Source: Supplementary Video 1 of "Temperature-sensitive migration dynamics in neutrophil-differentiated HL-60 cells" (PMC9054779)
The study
The authors use human promyelocytic leukemia HL-60 cells, differentiated into neutrophil-like cells with 1.3% DMSO for 5-7 days, as a model for neutrophils. They test how temperatures from 30 to 42 °C, surface coating, serum level and temperature gradients affect the cells' attachment and migration.

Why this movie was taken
It follows one field of differentiated cells while the temperature of the whole dish is changed, from 37 °C up to 42 °C and back to 37 °C. The cells appear to be in the control condition (uncoated glass, medium with 10% FBS), but the caption does not confirm this. Single panel, phase contrast, no fluorescent marker; the paper's time-lapse movies used a 10x objective. The elapsed time (read as h:min:s) and the temperature are printed at top left. The clock runs from 00:00:00 to 02:34:40 over 465 frames, about 20 s per frame. No scale bar is visible in the frames supplied.

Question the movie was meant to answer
What do the cells on the glass do, if anything, as the temperature is raised and then returned to its starting value?

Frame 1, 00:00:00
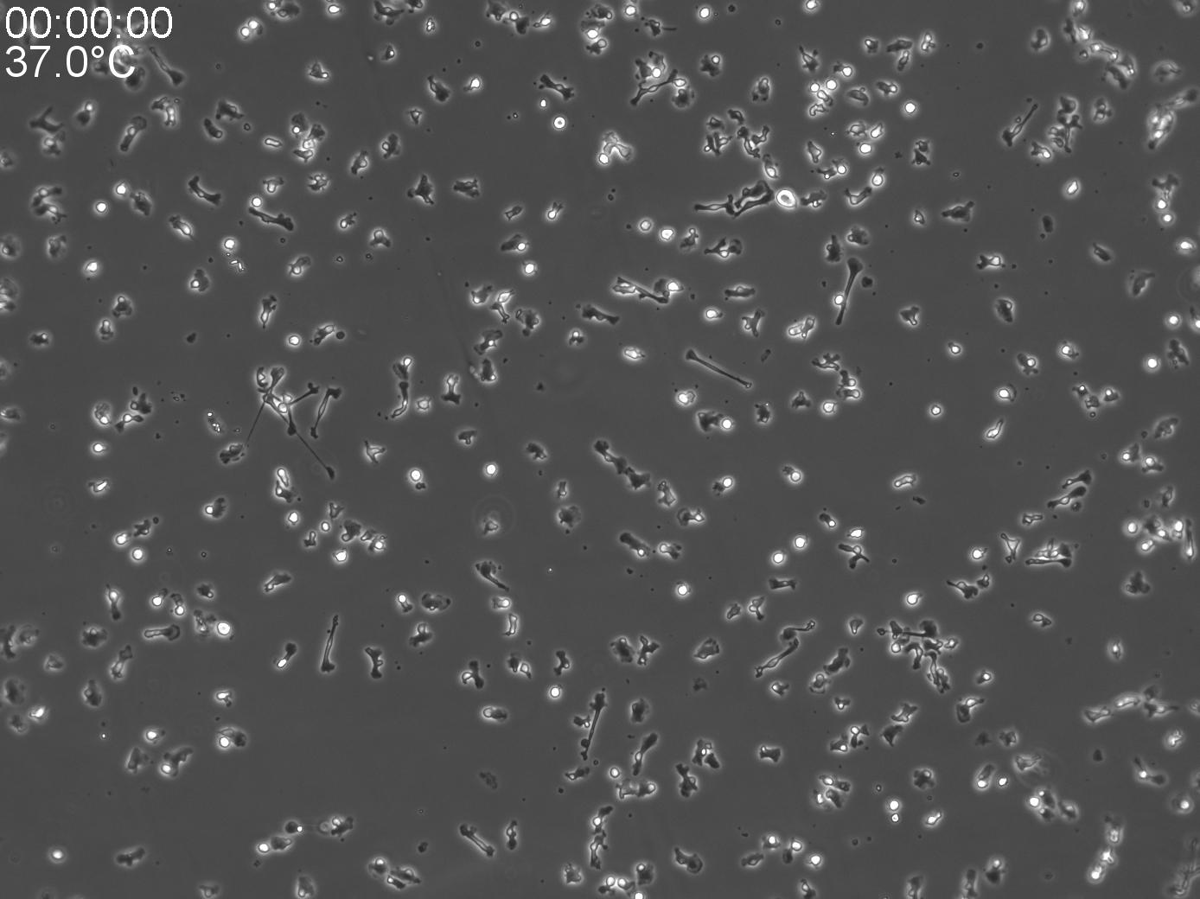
These neutrophil-like HL-60 cells are at 37 °C, and most of them are attached to the glass and polarised. In a crawling neutrophil, Rac-driven actin polymerisation pushes out a thin front, β2 integrins such as Mac-1 grip the surface through adsorbed serum proteins, and RhoA-driven myosin II contraction pulls the rear free. Speed and shape depend on the balance between grip, protrusion and contraction, and each of these involves enzymes or binding steps that could respond to temperature. Raising the dish to 42 °C, a high-fever temperature, and then cooling it tests whether attachment shifts and whether any shift reverses.

Phase contrast reports attachment here: flat, spread cells look dark, while rounded, thicker cells are bright with a halo. Most cells are dark and irregular, many with a broad lobe at one end and a narrower tail, as expected of migrating cells. Some are drawn into long dumbbells or thin tethers, probably because their rears have not released while the front advanced. A minority are round and bright, so they are weakly attached, or perhaps unhealthy or undifferentiated. Cells also sit in small clumps. The population is therefore mixed from the start, and one frame cannot show who is moving.

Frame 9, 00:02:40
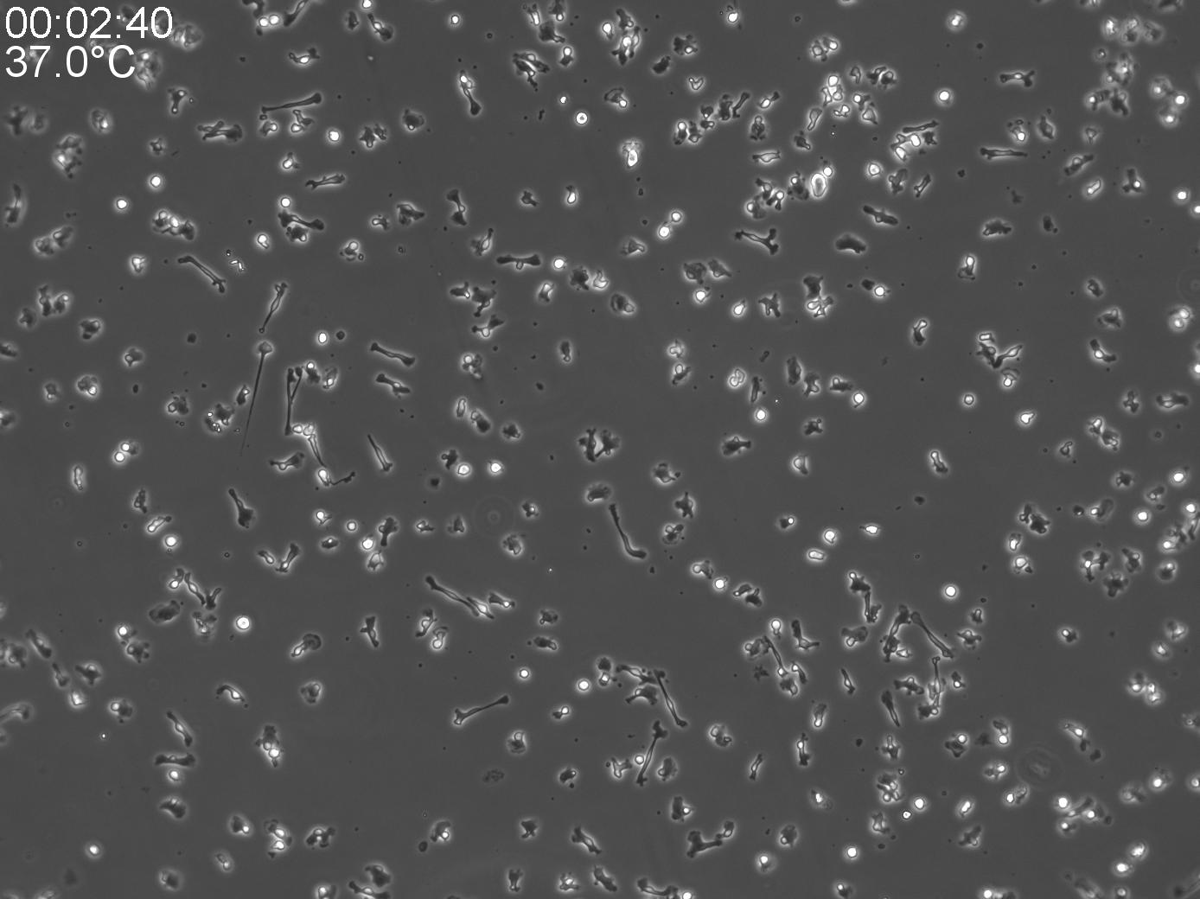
At a steady 37 °C, the attached cells are crawling: dark, spread cells change shape and position from one 20 s sample to the next and head in different directions. That pace fits rapid actin turnover and short-lived integrin adhesions, with no shared direction to suggest a common guidance cue.

The long forms are transient. Cells stretch over tens of seconds, then shorten abruptly, while others elongate elsewhere. Many have spread lobes at both ends, so competing fronts probably explain some dumbbells better than the unreleased rears I proposed; touching or separating cells could look similar. Shortening probably occurs when one end loses grip and the cortex contracts.

Many round, bright cells instead drift together by about one or two cell widths, while small specks on the glass stay put. That suggests slow medium flow carrying loosely held cells, not migration. The mix of spread and round cells has not clearly changed, giving a baseline before warming.

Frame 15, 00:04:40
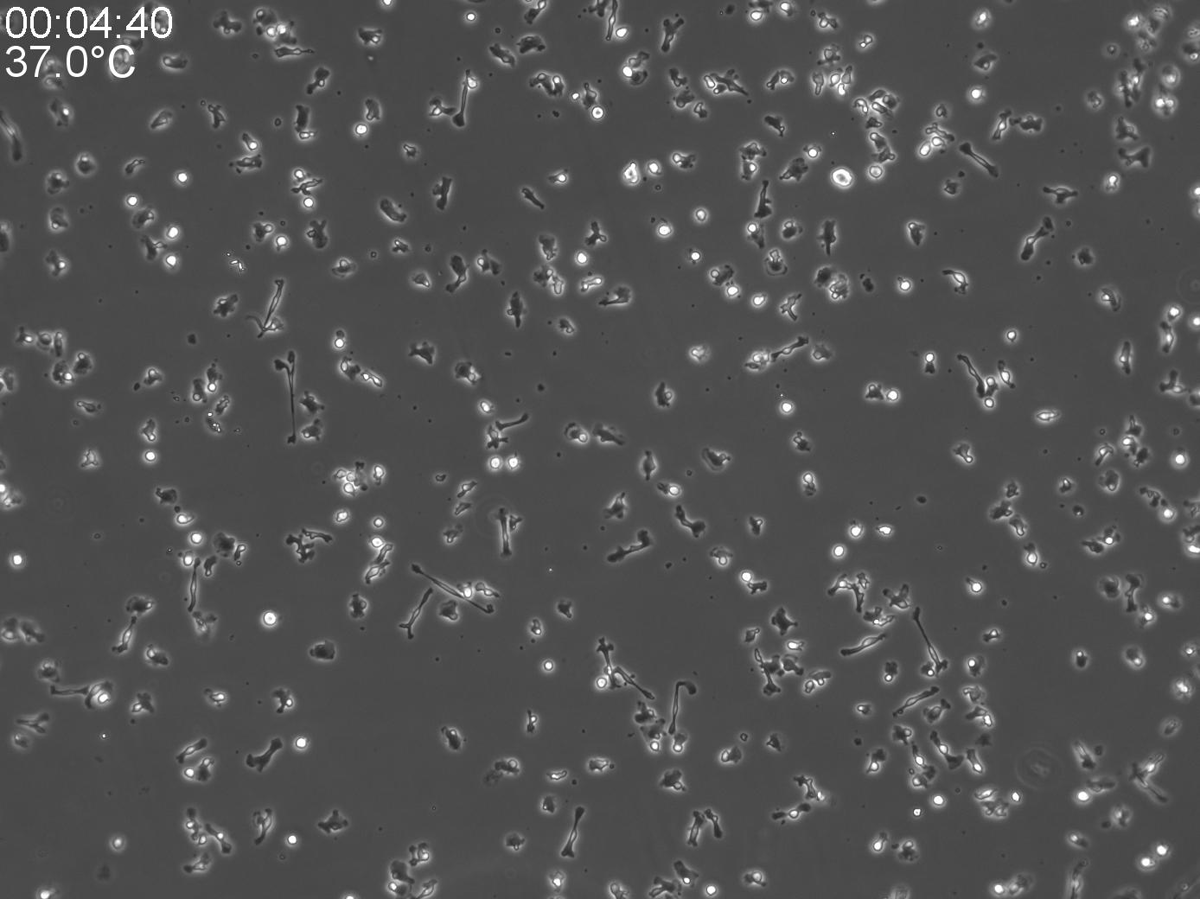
Still at 37 °C, the attached cells keep crawling and changing shape in scattered directions, so the baseline motile state is holding. Near the left side of the field, a thin tether below an elongated cell stays taut until about 03:40, bends by 04:00, and has largely retracted by 04:40. Its far anchor probably let go, releasing tension held by the membrane and cortical actomyosin. This supports unreleased rears for at least some long cells, alongside competing fronts.

The neighbouring two-lobed cell stays stretched for the full two minutes, so my statement that long forms are transient was too general: some keep both ends gripped. Another cell, drawn out from a clump, shortens into a compact body within about 20 s, consistent with contraction outrunning adhesion at one end.

Isolated round cells keep drifting together past stationary specks, again suggesting passive transport. I see no clear population shift towards spreading or rounding.

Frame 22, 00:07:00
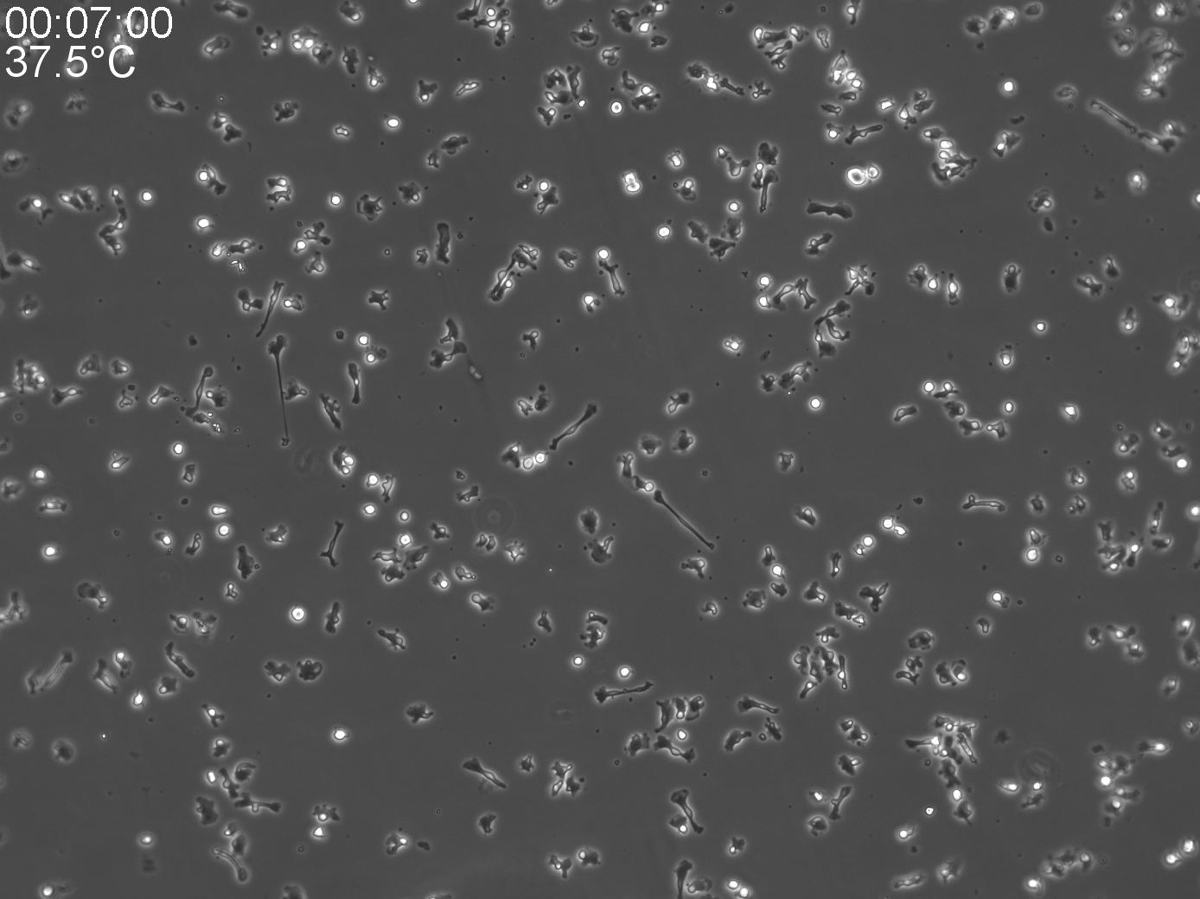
Warming has begun, but the reading is only 37.5 °C, from 05:00 onward, and the attached neutrophil-like cells keep crawling in scattered directions with no clear shift towards spreading or rounding. Any change in integrin grip or actomyosin activity over this half degree is too small to see against ordinary cell-to-cell variation.

Individual cells still cycle through stretch and recoil. Right of centre, one cell lies drawn between two ends from 06:00, is longest at 06:40 and has shortened by 07:00, probably because one end let go. The persistent two-lobed cell near the left remains anchored, now as a compact body with a long, very thin tether and a small terminal bead. One front has apparently won, leaving the other as an unreleased tail.

Toward the lower right, nearby cells gather into a tighter cluster by 06:40. Chance contact and cell-cell adhesion could explain this; neutrophils can also attract one another with secreted LTB4, but nothing here tests that. Many round cells keep drifting together.

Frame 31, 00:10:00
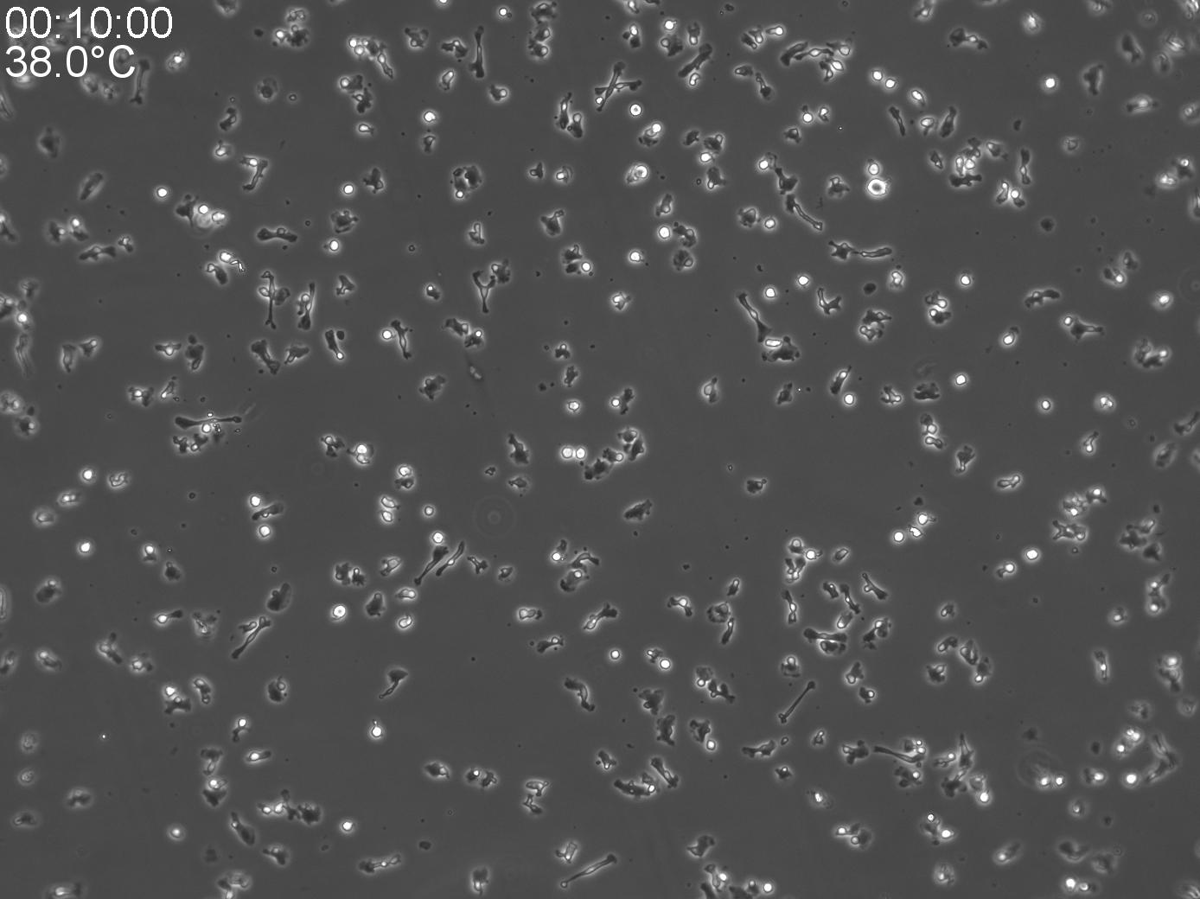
At 37.5 °C, reaching 38.0 °C by 10:00, the attached neutrophil-like cells still grip, crawl and change shape with no clear shift towards spreading or rounding. This small rise has not visibly upset the balance of adhesion, protrusion and contraction.

One cell toward the upper right supports competing fronts. At 07:00 it is a short dumbbell; it lengthens steadily until 09:20, keeping a spread lobe at each end while the middle thins. Probably both ends polymerise actin and hold the glass, while tension along the thin bridge limits signalling between them. By 10:00 that span is gone, through recoil or separation. A neighbour below stretches until 08:40, then becomes a short, curled body by 09:00. Extension takes minutes but recoil seconds, as expected if elongation follows crawling speed and shortening follows adhesion failure.

The persistent tether near the left is lost by 08:00, so even that long-held anchor was temporary. Many round cells keep drifting together past fixed specks.

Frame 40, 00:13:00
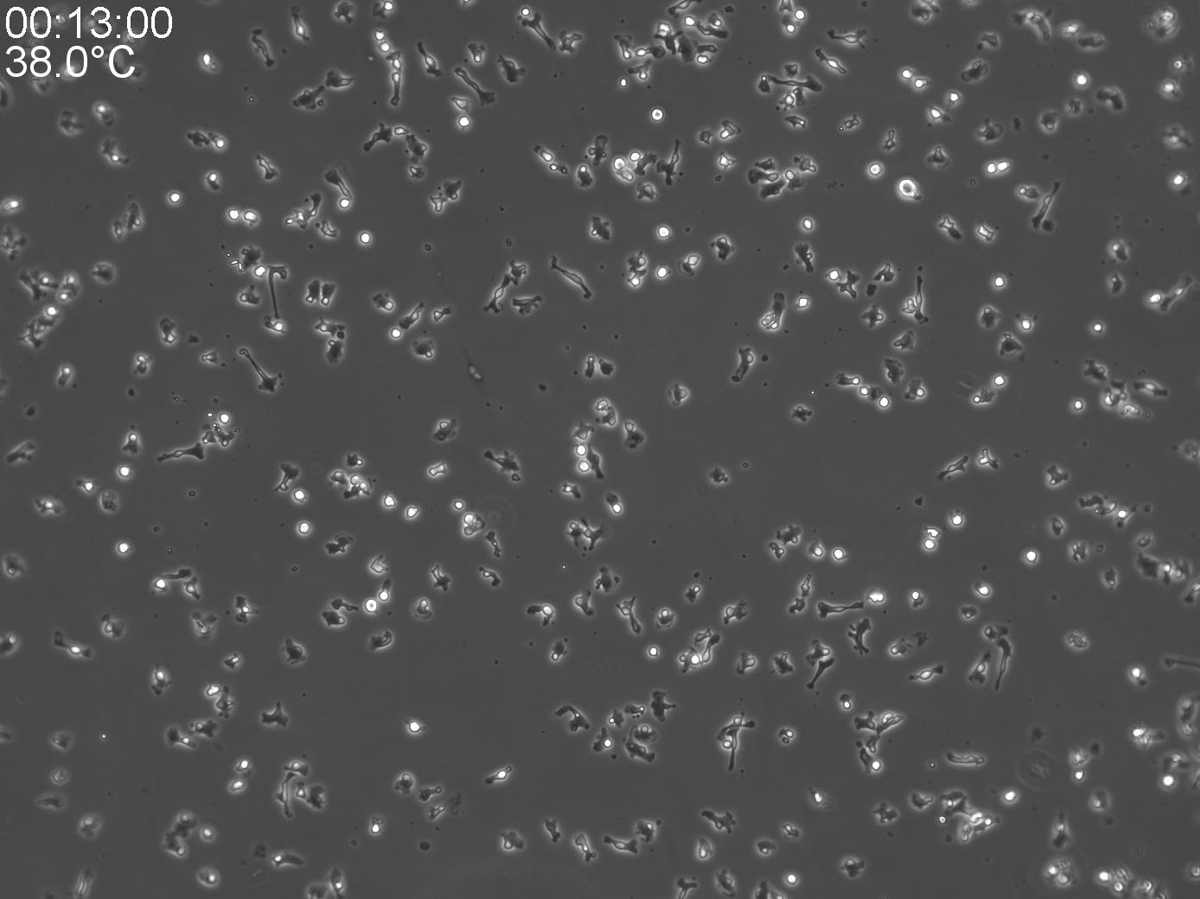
At a steady 38.0 °C, one degree above the start, the neutrophil-like cells keep gripping, crawling and reshaping in scattered directions. I see no clear shift towards spreading or rounding, so adhesion and contractility remain within the range of the 37 °C baseline.

Right of the field's centre, a two-ended cell has a slightly bent bridge at 10:00, pulls it longer and straighter by 10:40, and is a short body by 11:00. The straightening suggests that tension builds as the ends move apart, until one probably loses its hold. Just below and to the left, a cell beside a small clump stretches into a long dumbbell by 11:00. By 11:20 a V-shaped group lies there, and by 12:40 it has resolved into two compact, separate bodies. Most likely the dumbbell recoiled against a neighbour and the two crawled apart; division of one stretched cell into two pieces cannot be excluded. These contacts therefore look brief.

Many round cells still drift together, consistent with passive transport.

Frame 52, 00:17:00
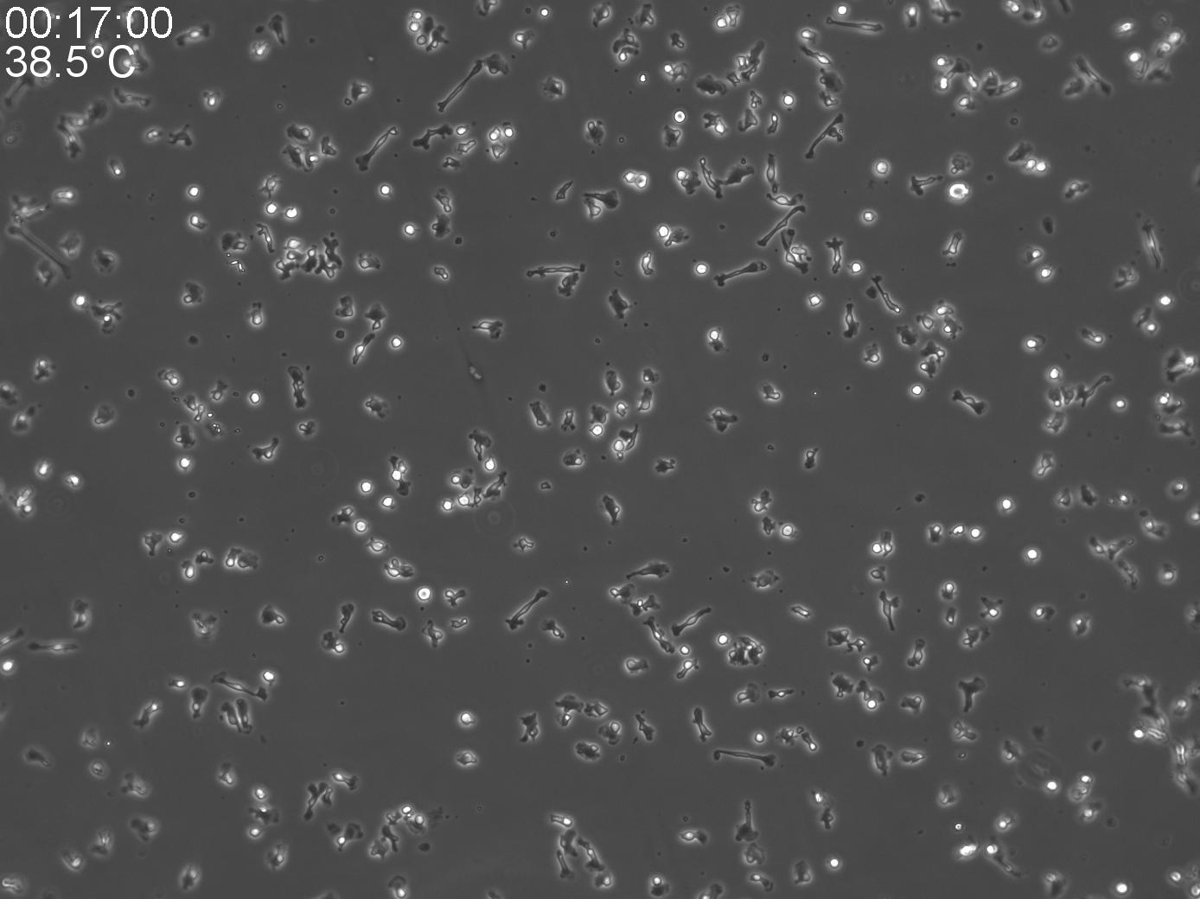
Through 38.0 °C and into 38.5 °C, reached by 15:00, the attached neutrophil-like cells keep extending, gripping and crawling in scattered directions. Long dumbbells are plentiful at 17:00, especially above and right of centre, but similar forms were common before warming, so without counts I cannot call this a temperature response.

Right of centre in the upper half, one cell lengthens between 14:20 and 15:00, then holds a similar span until 17:00 with a lobe at each end. Its two ends are probably balanced, each gripping firmly enough to resist tension in the bridge. A cell below it lengthens until 15:00, is shorter by 15:40 and compact by 16:20. Recoil is therefore not always a matter of seconds, as I implied: gradual shortening probably reflects an end sliding or retracting under contraction.

Many round cells still drift, yet one toward the right stays in place for all four minutes. Round cells can thus remain anchored, so shape alone does not prove detachment.

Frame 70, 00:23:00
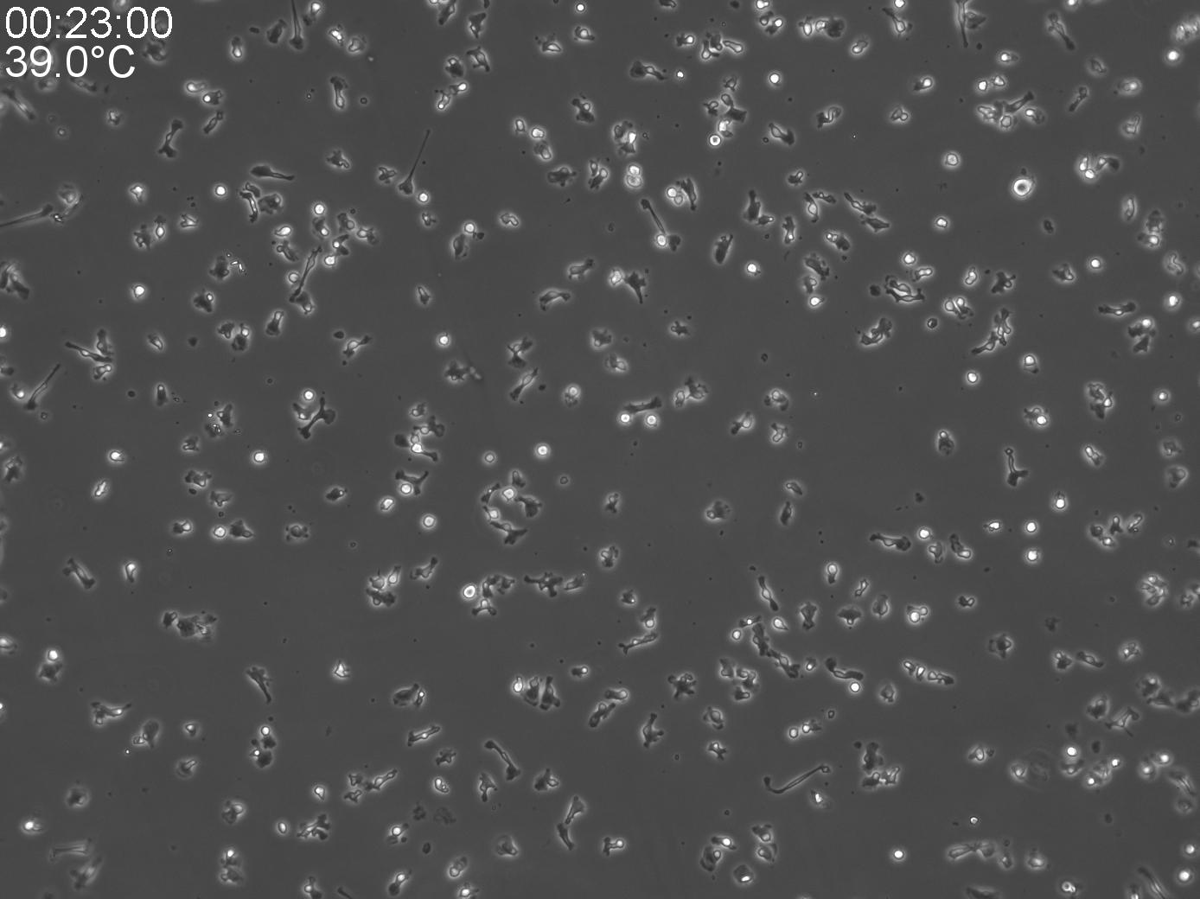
At 38.5 °C, and 39.0 °C by 20:00, the neutrophil-like cells still grip, stretch, recoil and crawl in scattered directions. Two degrees of warming has not visibly tipped adhesion against contraction; the number of long cells varies from minute to minute without a sustained trend.

An isolated cell in the right half shows that the cycle can repeat. It is short at 17:00, stretches until 20:00 with a spread lobe at each end, is compact by 21:00 and moderately elongated again by 23:00. It therefore probably remains able to rebuild adhesions and actin-driven protrusions after one end lets go. A nearby cell stretches between 20:00 and 21:00 and is compact by 22:00, so one-minute extensions also occur. The balanced spans right of centre at 17:00 have shortened by 19:00.

Many round cells still drift together, while the anchored one toward the right remains in place, suggesting persistent attachment without spreading.

